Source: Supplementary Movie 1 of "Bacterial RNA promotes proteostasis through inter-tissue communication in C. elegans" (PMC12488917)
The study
The authors rear C. elegans on different E. coli strains, alone or mixed, and compare lifespan, brood size, development, movement in old age and protein aggregation in body-wall muscle.

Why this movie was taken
It is one of four movies of wild-type worms of advanced age, one per diet: OP50 (this movie), HT115, and OP50:HT115 mixtures at 1:1 and 1:10. OP50 is an E. coli B strain and HT115 a K-12-derived strain; both are standard laboratory foods for worms. Worms were kept at 20 °C on nematode growth medium agar plates seeded with the bacteria. The paper's movement test used worms about 16 to 20 days old, touched gently with an eyebrow hair; whether the worms are touched in this movie is not stated. The view is a single panel of transmitted light, with no fluorescent marker; worms look dark on the pale plate surface. Exact age in this movie, frame interval, playback speed and scale are not given. The first and last frames show different fields of view.

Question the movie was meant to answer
How, and how much, do old wild-type worms kept on OP50 move?

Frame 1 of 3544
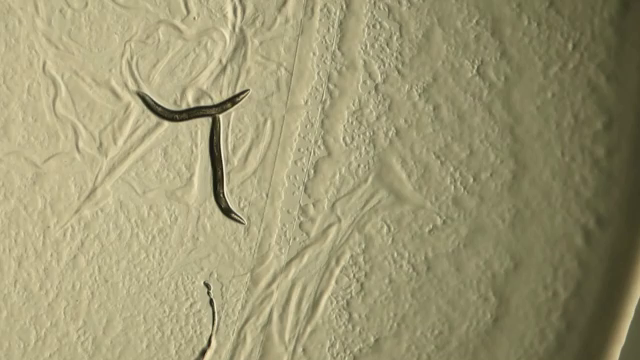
The system is the locomotor machinery of old *C. elegans*: a pressurised, cuticle-bound body bent by four longitudinal strips of body-wall muscle. In a healthy worm, excitatory cholinergic motor neurons contract muscle on one side while GABAergic neurons relax the opposite side. Alternating dorsal and ventral bends then travel along the body and push against the agar, giving forward or backward crawling. In ageing worms, other work shows motor neuron signalling weakening and sarcomeres becoming disordered, with protein aggregates building up in muscle. Bacterial diet may alter how fast this happens, so the movie asks how much coordinated bending survives on OP50.

Two worms lie in contact, one meeting the other's mid-body. Both hold shallow postures: one is a gentle arc, the other nearly straight except for a bend near one end, so neither shows a deep, full sinusoid. The bodies are intact and dark, largely because gut and other tissues scatter light; the paler tapered ends are probably heads, where the pharynx is clearer. Curving grooves in the lawn suggest earlier crawling, but not when or by which worms. One frame cannot separate a resting worm from a weak, paralysed or dead one, so motility is still undetermined.

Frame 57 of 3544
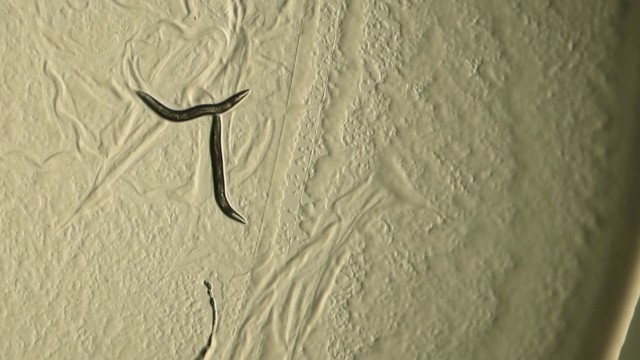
Neither worm crawls over this interval, but the upper one is not quite still. Its posture shifts slowly: a faint counter-bend begins between two same-sided bends of its body, and the end nearest its neighbour draws in by about 1% of body length. The lower worm shows nothing beyond the small uncertainty of the comparison and keeps the same bend and contact point. A new bend of opposite sign is hard to get from a body lying passively in the lawn, so the upper worm's motor circuit is probably producing weak, slow contraction on one side. There is no head swing and no gain in ground.

The lower worm's stillness does not yet mean paralysis. In other studies, old worms spend long periods motionless yet can still move when touched, so the deficit may lie in the drive to start moving as well as in muscle strength. For that worm quiescence, weakness and death all remain possible, particularly because the real duration of these 56 frames is unknown and pharyngeal pumping cannot be resolved at this magnification.

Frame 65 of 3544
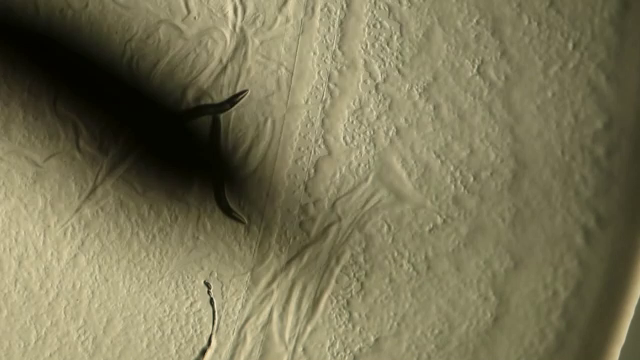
Both worms still hold their postures as an out-of-focus dark object, probably the experimenter's hand or the handle of a touch tool, comes in above the plate and covers most of their bodies. The ends that stay visible, one from each worm, have not moved or changed their bend, so neither motor circuit has yet launched a visible escape; the hidden parts cannot be judged.

If this is the eyebrow-hair test, the movie is shifting from spontaneous movement to evoked movement. In other work, gentle touch opens MEC-4 channels in touch receptor neurons, which act through command interneurons to drive backward crawling after anterior touch or forward crawling after posterior touch. That would separate a low drive to move from failing muscle. No contact is visible yet, however, so the lack of movement is not a failed touch response. A passing shadow alone would not be expected to act as a strong stimulus.

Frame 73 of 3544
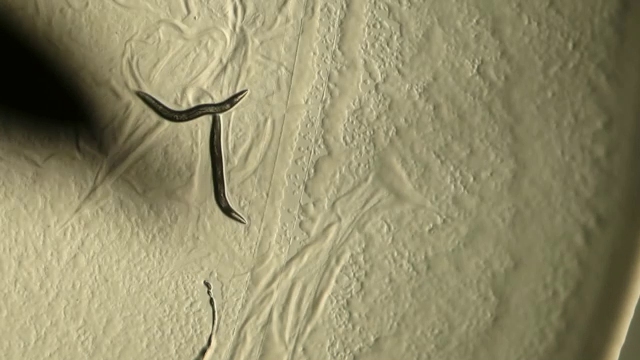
Neither worm produces a visible escape as the dark object draws back to one side and exposes both bodies again. The lower worm's exposed parts sit where they were, still nearly straight apart from its bent end, and the end-to-side contact persists. The upper worm now holds a broad bend with a shallow counter-bend. That counter-bend was barely present at the start of the movie, so it has grown slowly and not as a startle; the tip nearest the neighbour has drawn in by another 1% or so of body length, close to the limit of what can be judged. This fits weak, slow output from its motor neurons more than a passively held curve.

Neither worm has been visibly displaced or dented, and the object stays out of focus, so I see no evidence that it touched them. A brief contact while they were covered cannot be excluded. The touch circuit therefore remains untested. The lower worm's stillness still fits quiescence, weak muscle or death. The smooth, unshrunken outlines suggest that internal pressure is maintained, which makes long-dead, collapsed bodies less likely but does not prove life.

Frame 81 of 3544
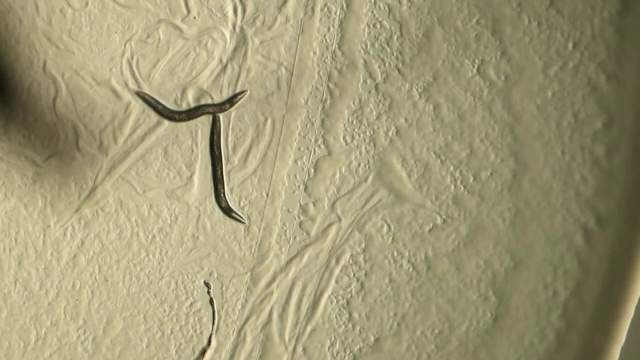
Neither worm escapes as the dark object withdraws almost completely, so no delayed startle follows its pass over them. The lower worm keeps its bend, place and contact. The upper worm goes on with the slow change it began before the object arrived: its counter-bend is deeper than at the start and the bend at its end near the neighbour is more curved, while that tip has drawn in by about 2% of body length in all. The trend shows no clear break, which argues for weak spontaneous muscle activity and against a reaction. There is still no crawling rhythm and the nearby grooves gain no fresh track. Because no touch was seen, this says nothing about how much evoked movement the muscles can produce.

The worms' continuing contact with each other is not a useful touch test either. In other work, the gentle-touch receptor neurons respond mainly when pressure is applied or removed and adapt quickly to steady pressure, so a neighbour resting against the body would probably not keep driving withdrawal. Quiescence, weakness and death all remain possible for the lower worm; the upper one is probably alive.

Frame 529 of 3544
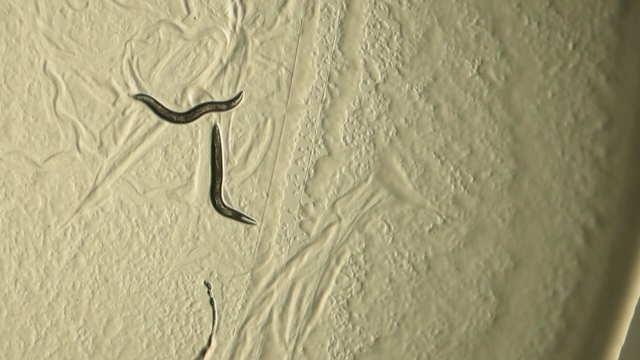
The upper worm can still contract body-wall muscle, but what it does is slow and mostly local. Before any hair comes near, its bends deepen and shift along the body while it creeps about 5% of its length away from its neighbour's side, a slow spontaneous movement. The hair then reaches the lower worm near its contact end, moves down and presses into its bend. The body kinks under the hair and is dragged back by about a tenth of its length, breaking contact, then recoils slightly when released. Afterwards this worm hardly changes, so its new posture is explained by the push and the grip of the lawn and does not prove that it is alive.

The hair next meets the upper worm's far tip, its flank and the far tip again. During these contacts that tip extends by several percent of body length and the opposite end flattens. After the last contact the far tip draws back, and the opposite end curls into a hook, opens and starts to bend again.

Touch neurons probably recruit this motor circuit, but contraction stays weak and both worms remain in place. Weak motor output, muscle decline and low drive all fit; only the lower worm might still be dead.

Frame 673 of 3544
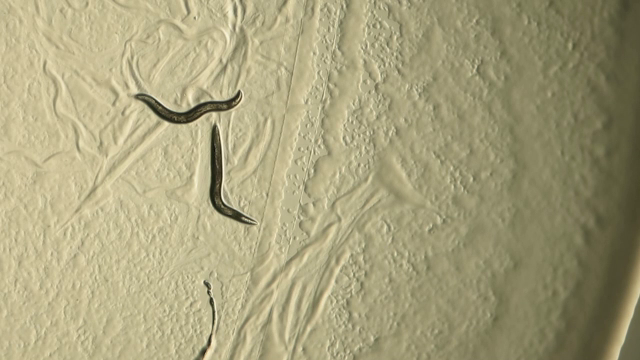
Both worms have returned to inactivity after touch, and neither motor circuit goes on to produce crawling. No hair is near them over these 144 frames. The lower worm keeps the bend it took up after touch and does not slide, and the upper worm's mid-body curve stays fixed in its place in the lawn.

The one likely exception is the upper worm's end nearest its neighbour, which hooks slightly more tightly and stays that way. With no tool present, this is probably a weak spontaneous contraction of local muscle. If that end is the head, as its paler tip hints, the bend could come from head and neck motor circuits, which can act partly apart from the body-wave circuit. The movement is small, and it does not spread backward.

Touch therefore evoked a transient response rather than a lasting switch to locomotion. Low arousal and weak neuromuscular output would both look like this.

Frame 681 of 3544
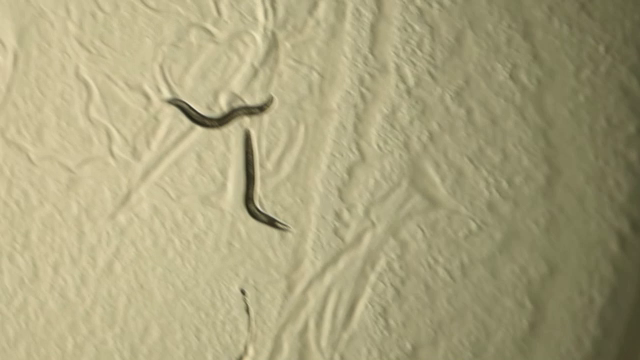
Neither worm moves itself over this short interval. Both bodies shift together with the lawn grooves and the debris, so the plate or the view moved and the worms did not crawl. Their bends, the narrow gap between them and their fit to the surrounding tracks are all preserved. The upper worm's end still hooks and the lower worm keeps its sharp bend, though the softer focus could hide a very small twitch.

If the plate itself was moved, both worms probably felt some vibration. In other work, a tap on the plate excites the same touch receptor neurons as gentle touch and usually makes young worms reverse. Neither worm reverses here, but the strength of any jolt is unknown and only eight frames have passed, so this is weak evidence for reduced mechanosensory or motor drive. The local responses to the hair remain the better measure of what these worms can do.

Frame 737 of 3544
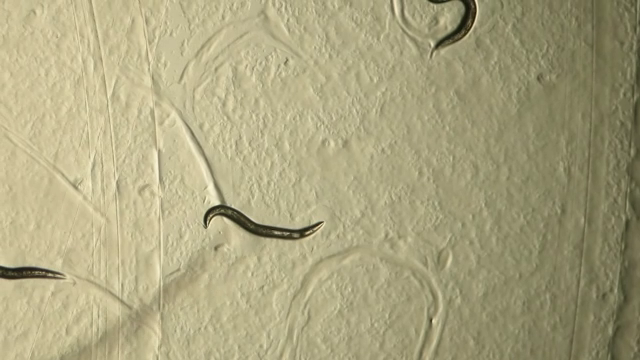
The original two worms have left the view, so the movie is now sampling other animals on the plate, and these are just as inactive. The worm that comes into full view holds one tightly hooked end and a shallow S along the rest of its body. Its tips keep the same distance from the nearby lawn marks, so all the apparent travel is the plate or view moving. Its motor neurons produce no visible travelling wave. The parts of two neighbours that can be seen, one nearly straight and one strongly curved, show no clear crawling either.

A smooth, body-wide groove runs up to this worm, and another leads from the straighter neighbour's tip. These worms probably made them by crawling earlier, with few deep bends, though dragging is possible. Pale patches inside the worm may be thinned gut or fluid, as described in aged worms elsewhere, but this is a guess.

A blurred, slanting shape now nears the hooked end, probably the hair. No contact is visible, so the touch response is still untested here.

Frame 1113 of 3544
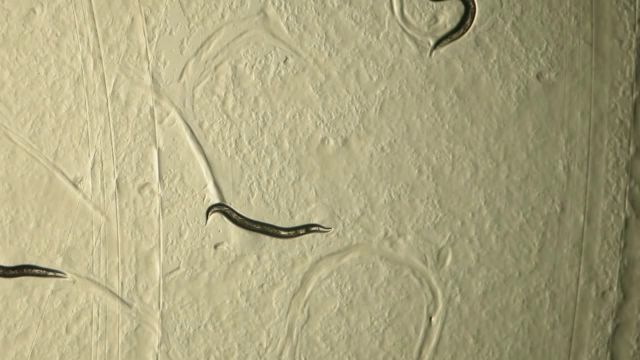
Touch evokes a response mainly at the far end of the body, showing that this old worm still has excitable muscle and probably a working path from touch neurons to motor neurons. The hair works around the hooked end and finally presses its tip. While it is still there, the opposite end already begins to lift. After the hair goes, that end curls into a sharp hook, reopens, bends clearly to the other side and then extends outward. Bending so far from the hair, lasting long after it has left, cannot be passive pushing, and the change of side shows that dorsal and ventral muscle there can be used in turn.

The first bend moves back from the tip to about a quarter of body length and then fades, while the hooked end stays beside the old groove. A wave therefore starts but does not sweep the body, and the worm gains only a small fraction of its length in reach. The pressed tip is drawn into a thin, whip-like point, which suggests the tail, so the mobile end is probably the head. Tail touch then recruited head bending without sustained crawling. Weak propagation along the motor circuit or weak mid-body muscle could limit it. Neither neighbour clearly crawls.

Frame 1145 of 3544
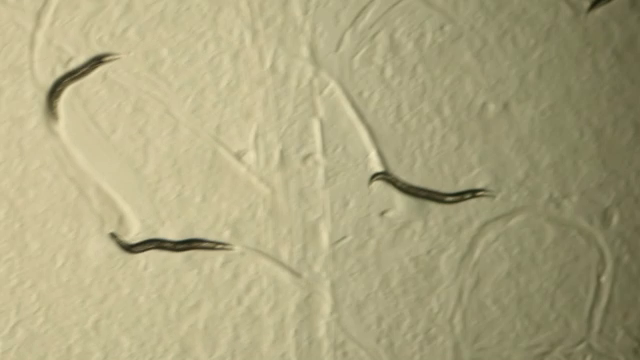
The touched worm has stopped responding and settled, so its motor circuit did not carry the evoked bending over into crawling. Its hooked end stays beside the old groove, its mid-body curve is unchanged, and the end that had flexed and reached outward now holds its position against the nearby lawn marks. All three visible bodies move together with the grooves when the plate or view shifts, so that travel is not locomotion.

The nearly straight neighbour is now visible whole. It has a small bend at its far end, and a groove leads away from each end. The groove beyond the bent end leads toward a newly exposed, strongly curved worm. The tracks suggest that these animals once crawled further than they do now, though which worm made which groove is unknown. Neither shows a clear travelling bend, but motion blur and soft focus leave little time to judge them, and neither has visibly been touched yet.

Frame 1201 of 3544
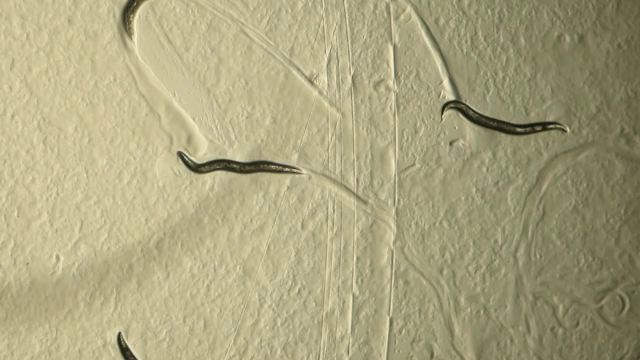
The nearly straight neighbour and the newly visible worm show no spontaneous crawling. As the view moves and focus sharpens, the neighbour keeps its fixed bend and its fit to the grooves at both ends, so its motor circuit produces no travelling wave.

The previously touched worm may still have slight local muscle activity. The tip of its mobile end seems to curve a little more to one side, while the hooked end and mid-body stay put. Earlier blur makes this uncertain, but with no hair in contact it would be a weak spontaneous bend. The hooked end now tapers to a fine point, and pale patches near the mobile end could include the pharynx. Both weakly support the guess that the hair touched the tail and the head responded.

A diffuse shadow now falls beside the straight neighbour, perhaps from an approaching tool. No contact is visible, so its evoked response is still untested.

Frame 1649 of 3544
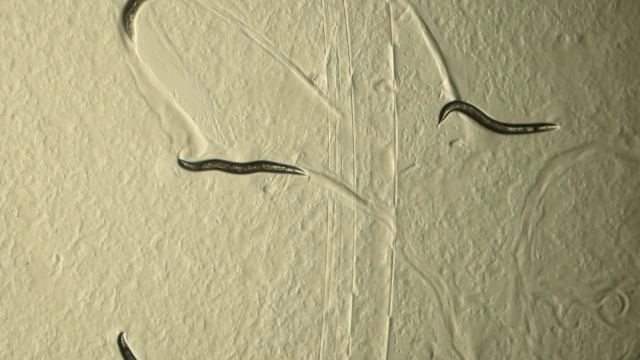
Two old worms now bend one end repeatedly while the rest of the body barely advances. The hair first comes down across the mid-body of the nearly straight neighbour. Within a few frames the whole animal shifts by almost a tenth of its length toward its bent end, then slides back over a longer time. This jump is far quicker than anything it does later and happens under the hair, so a push may explain it as well as a brief escape. The hair then meets the tapered end and leaves fresh marks. The opposite end starts to curl during these contacts, hooks tightly after the hair has gone, reopens and finally lowers, so this later bending is active contraction.

The previously touched worm does much the same with no hair nearby: its mobile end straightens, bends one way, then the other. This may be spontaneous or a long after-effect of its touch. Later that end draws back and the hooked end reaches out, a shift that would be backward if the mobile end is the head.

In other work, head bending can continue when waves fail to pass the neck (PMC5780042). If these ends are heads, that control survives here better than propagation along the body, which could fail through weak motor signalling or weak muscle.

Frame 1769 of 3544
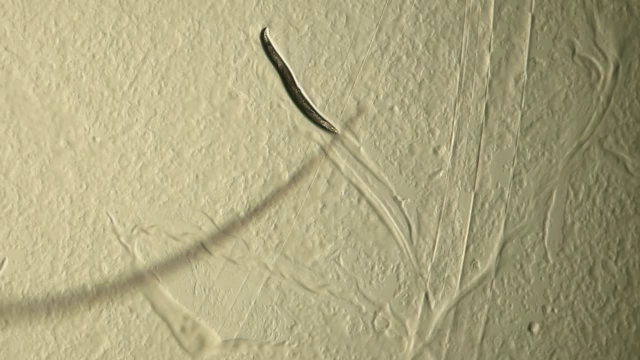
Both old worms keep bending one end with no hair near them, so dorsal and ventral muscle there can still be activated in turn. The straight neighbour's hooked end straightens, then curls to the opposite side, while its mid-body and far tip barely move in their groove. The previously touched worm's mobile end also hooks over. Its other hook opens slightly and the body shifts a little that way, extending the small drift seen earlier, which is backward if the mobile end is the head. Local alternation without a strong body wave fits a working head and neck circuit paired with weak propagation or weak mid-body muscle.

The view then moves to another worm, probably the one whose tip showed at the edge before. It holds a shallow curve and a slightly bent tip, with grooves leading from its other end that suggest past crawling. The hair now hangs over that other end, out of focus. Contact is unproven and no clear response has begun.

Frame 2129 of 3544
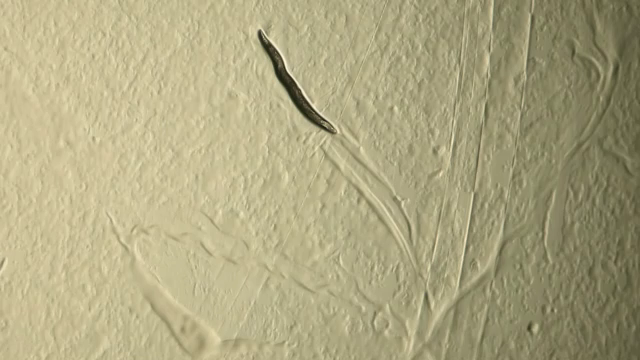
This old worm can still contract muscle near its leading end, but the bending is slow, local and moves it almost nowhere. The hair comes into focus across the end beside the grooves, at the nearby flank and then across the body nearer the other end, leaving marks in the lawn, so contact is likely at more than one place. While it is there the far hook tightens slightly, then begins to open. After the hair leaves, the hook goes on unrolling slowly but stays curved to its original side, while a shallow bend of opposite sign forms just behind it and deepens to several times its first strength. The rear half and the end at the grooves stay in place.

Because the second bend grows with no hair nearby, it is probably active contraction, a slowly developing response to touch or spontaneous movement. Untracked lawn ahead of the bending end suggests it led earlier crawling and is probably the head. As in the earlier worms, head and neck control seems to outlast propagation along the body, though weak mid-body muscle or low drive would look the same.

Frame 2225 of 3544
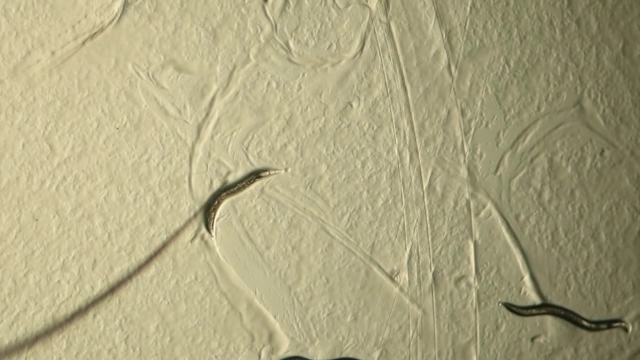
This old worm gives no clear, lasting escape to a likely touch. It is probably the strongly curved animal seen earlier, at the far end of the straight neighbour's groove. The hair comes into focus across its end beside that groove, seems to press the tip, then lifts, leaving fresh marks in the lawn. The nearby curve may flatten slightly while the hair is there and returns as it lifts. Passive displacement and elastic recoil, helped by internal pressure and the cuticle, could explain this without muscle contraction. The opposite end stays still and no body wave forms.

The missing response could arise at any step from touch receptor neurons through command interneurons to muscle. It may also simply be late. The still end narrows to a pale, fine point, possibly the tail, which would make this a head touch, but polarity is uncertain.

The worm touched earlier has moved while out of view. Its once-hooked end has opened and now reaches well past the old groove, and its mobile end is hooked over. It probably slid backward along its own track, so slow movement went on long after its touch, though too slowly to carry it away.

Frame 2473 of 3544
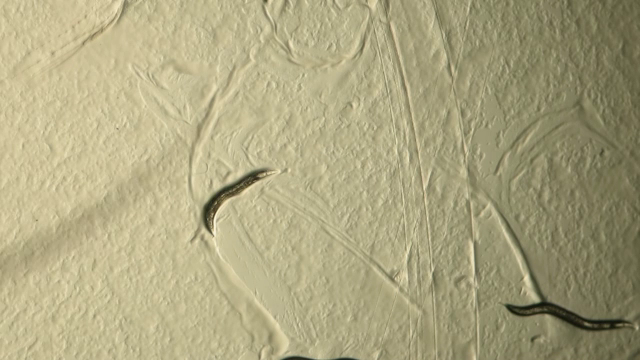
The strongly curved old worm still gives no visible escape, even though the hair now comes into focus across its body and reaches the pale, pointed end, where contact is likely. After the hair leaves, the worm keeps its bend and its place among the grooves, and the pointed tip does not move. The groove-side end curls in very slightly, by about 2% of body length, too little to separate weak contraction from elastic settling. The delayed response I suggested earlier has not clearly appeared. With both ends now probably touched, a fault confined to one set of touch neurons is a less likely explanation than deep quiescence, failed motor output, severe muscle weakness or death.

Its neighbour, not touched again here, still contracts muscle. Its hooked mobile end opens, extends and then swings from side to side in small bends. The opposite tip stays within about 1% of body length of its place and the mid-body curve changes little, so this is head or neck bending without net drive forward or backward. Old worms on this plate therefore differ in remaining motility. The hair's blurred shadow is returning beside the curved worm.

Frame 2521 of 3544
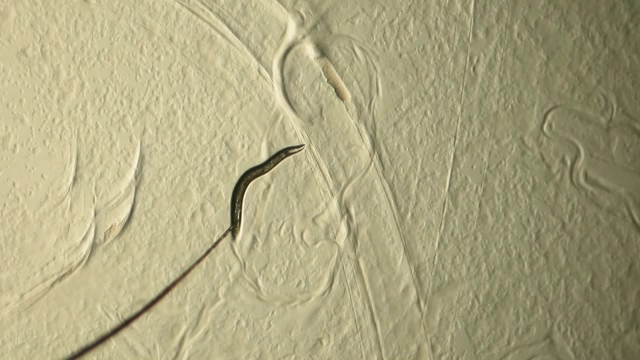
The strongly curved worm leaves view without a late response, holding its bend among the same grooves. Its failure to respond remains unexplained, and it looks somewhat shorter than its neighbours, which could reflect age-related shrinkage or a lasting contraction.

The touch test now moves to another old worm, whose motor circuit shows no travelling bend before contact. Its broad curve and slight counter-bend stay fixed while the view shifts and the hair descends. The hair comes into focus across the worm just short of one pale tip, so touch is likely. Neither end has yet withdrawn or extended. Earlier worms often bent only after the hair left, so this is too soon to call a failed response.

A narrow, winding groove runs from the touched end into a loop, suggesting that this worm once crawled with curved bends. If it made that trail moving forward, the touched end is probably the tail, and an intact touch circuit would favour forward movement.

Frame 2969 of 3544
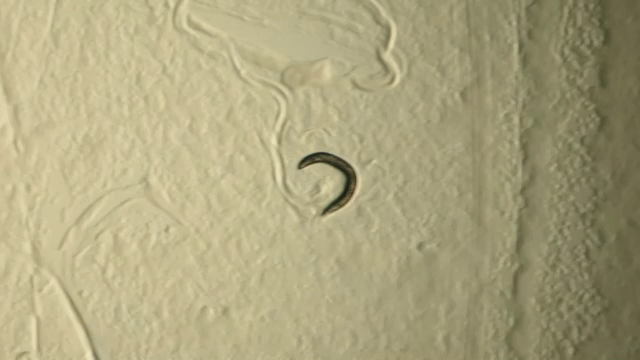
This old worm responds to a clear touch with slow bending at the far end, so the stillness just after first contact was not a failed response. The hair presses near its tip several times and kinks the body there. Almost as soon as it lifts away, the distant tip swings aside. It hooks, partly straightens, then hooks again to the same side more deeply, and finally reopens. Timing and distance from the hair point to active contraction.

The deep bend moves back from the tip to about a quarter of body length, and the counter-bend behind it shifts from about two fifths to just past mid-body. Meanwhile the touched end draws in by about 6% of body length and leaves a short empty groove. If the bending end is the head, as the trail suggested, this is slow forward movement away from the touch, in which bends do pass along the body but fade before a full cycle. A slightly farther position of the touched end at first may be no more than displacement by the hair. Weak propagation, weak muscle or low drive would all look like this.

Another worm then enters view, held in a C beside a winding groove. It changes little over this short view, and no hair is touching it.

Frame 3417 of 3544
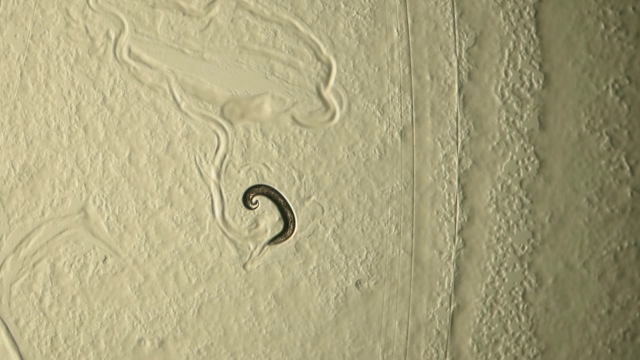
This old worm moves before it is touched, then answers a clear touch with its strongest sustained movement so far. With no hair near, its smooth C slowly becomes angular as a shallow counter-bend forms behind one end, so its motor circuit is spontaneously active. The hair then strokes and presses the other end beside the groove several times. As it finally lifts away, the far end hooks and tightens steadily into a near spiral, while more of the body behind it joins the curve. The touched end, which at first reaches slightly outward, is drawn in by about 14% of body length, leaving an empty groove.

The bend that lay at mid-body moves back to about three quarters of the length during this retreat. The body is therefore sliding through its own curve, a slow piece of forward crawling if the coiled end is the head. Posterior touch neurons have then probably recruited forward drive through command interneurons. What is missing is the next bend: the counter-bend behind the head fades and none replaces it, so contraction stays one-sided and the wave does not renew itself. That could reflect poor alternation between dorsal and ventral motor output, perhaps from weak inhibition, or muscle too slow to reverse the curve.

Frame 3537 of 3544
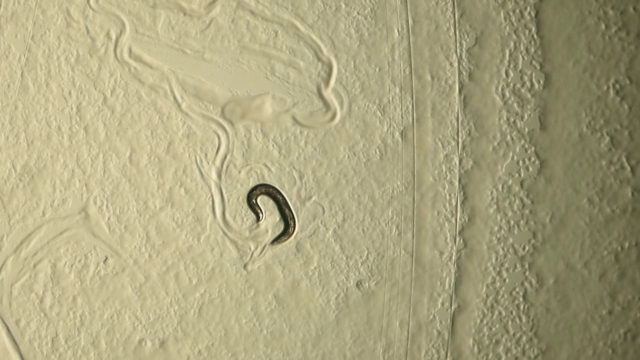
The old worm now opens its coil with no hair near it, so the one-sided contraction I described last time was a slow phase and not a fixed failure to reverse. The curled tip unwinds steadily, quickly at first and then more slowly, until it points back toward the touched end. By the close the tip seems to curve slightly the opposite way. Unwinding alone could be muscle relaxation plus elastic recoil of the pressurised, cuticle-bound body, but a counter-bend would need muscle on the other side to contract, so alternation probably survives in the presumed head.

The broad bend behind it persists, the mid-body barely changes, and the touched end makes no further retreat along its empty groove. The reversal therefore has not become a body wave or crawling. Across the sampled worms, local bending, often after likely touch, outlasts propulsion, while one worm gave no clear response; weak propagation, weak muscle and low drive remain unseparated. Any effect of OP50 itself needs the other diets for comparison.

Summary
An old worm crawls only if motor neurons alternate dorsal and ventral body-wall muscle contraction and pass each bend along the pressurised body. Touch normally recruits this circuit through touch receptor neurons and command interneurons. Before any visible touch, one of the first two worms slowly reshaped its bends while the other stayed fixed (frames 1–81). The hair then dragged the fixed worm passively and evoked slow local movement in the other (by 529), and by 673 both had largely settled. In the next group, a hooked worm bent its far end to both sides during and after touch (1113). Its nearly straight neighbour jumped under the hair, then bent one end (by 1649), and both went on bending without it (1649–1769). Another worm bent slowly after likely contact (by 2129). A strongly curved worm gave no clear response to likely touches (2225–2521). A further worm bent its far end and drew in its touched end (by 2969). The last worm moved slightly before touch, then drew its touched end away, coiled (by 3417) and uncoiled (3537). Bends travelled along part of the body in several worms, but none made a clear, full-body wave.

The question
The movie answers how these worms move clearly, but how much only partly. Most sampled worms still contract muscle, yet the movement is slow, strongest at one end and often follows likely touch. Continuously seen shifts were at most about 14% of body length (by 3417), one worm moved perhaps as far while out of view (1769–2225), and none crawled away. Frames 1–81 show slow reshaping in one worm only, 529 a passive drag and a small evoked movement, 1649–1769 repeated bending without the hair, 2225–2521 a worm with no clear response, and 2969–3537 the strongest retreat. Speed cannot be given without frame interval and scale. Worms were few, touch strength varied, exact age is unknown, and an OP50 effect needs the other diets.

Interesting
First, bending is strong at one end, presumed to be the head, and fades along the body. Bends moved from the tip to about a quarter of the length (1113, 2969), and in the last worm from mid-body to three quarters (3417). Propagation therefore seems slow and incomplete, not absent. In other work, blocking the neck leaves head bending while waves fail to pass (PMC5780042). The pattern is clear, but head identity and cause are uncertain. Calcium imaging of head and mid-body muscle, with optogenetic stimulation of motor neurons and muscle, could separate the causes.

Second, touch responses start during contact or soon after the hair's last contact but grow over one to three hundred frames (1113, 2969, 3417). This looks like slow execution more than a long delay, and could reflect slow motor output or slow muscle. Some bending is spontaneous, as it also occurs before touch (1–81, 2969–3417). I am moderately confident. Timed, force-controlled touches with untouched controls, plus touch neuron and muscle calcium imaging, would test it.

Third, the curved worm fails to respond while its neighbour moves (2225–2521), suggesting that decline varies between individuals, although deep quiescence or death is possible. Confidence in the cause is low. Repeated touch, pharyngeal pumping checks, and longitudinal tracking with muscle aggregate imaging would help.

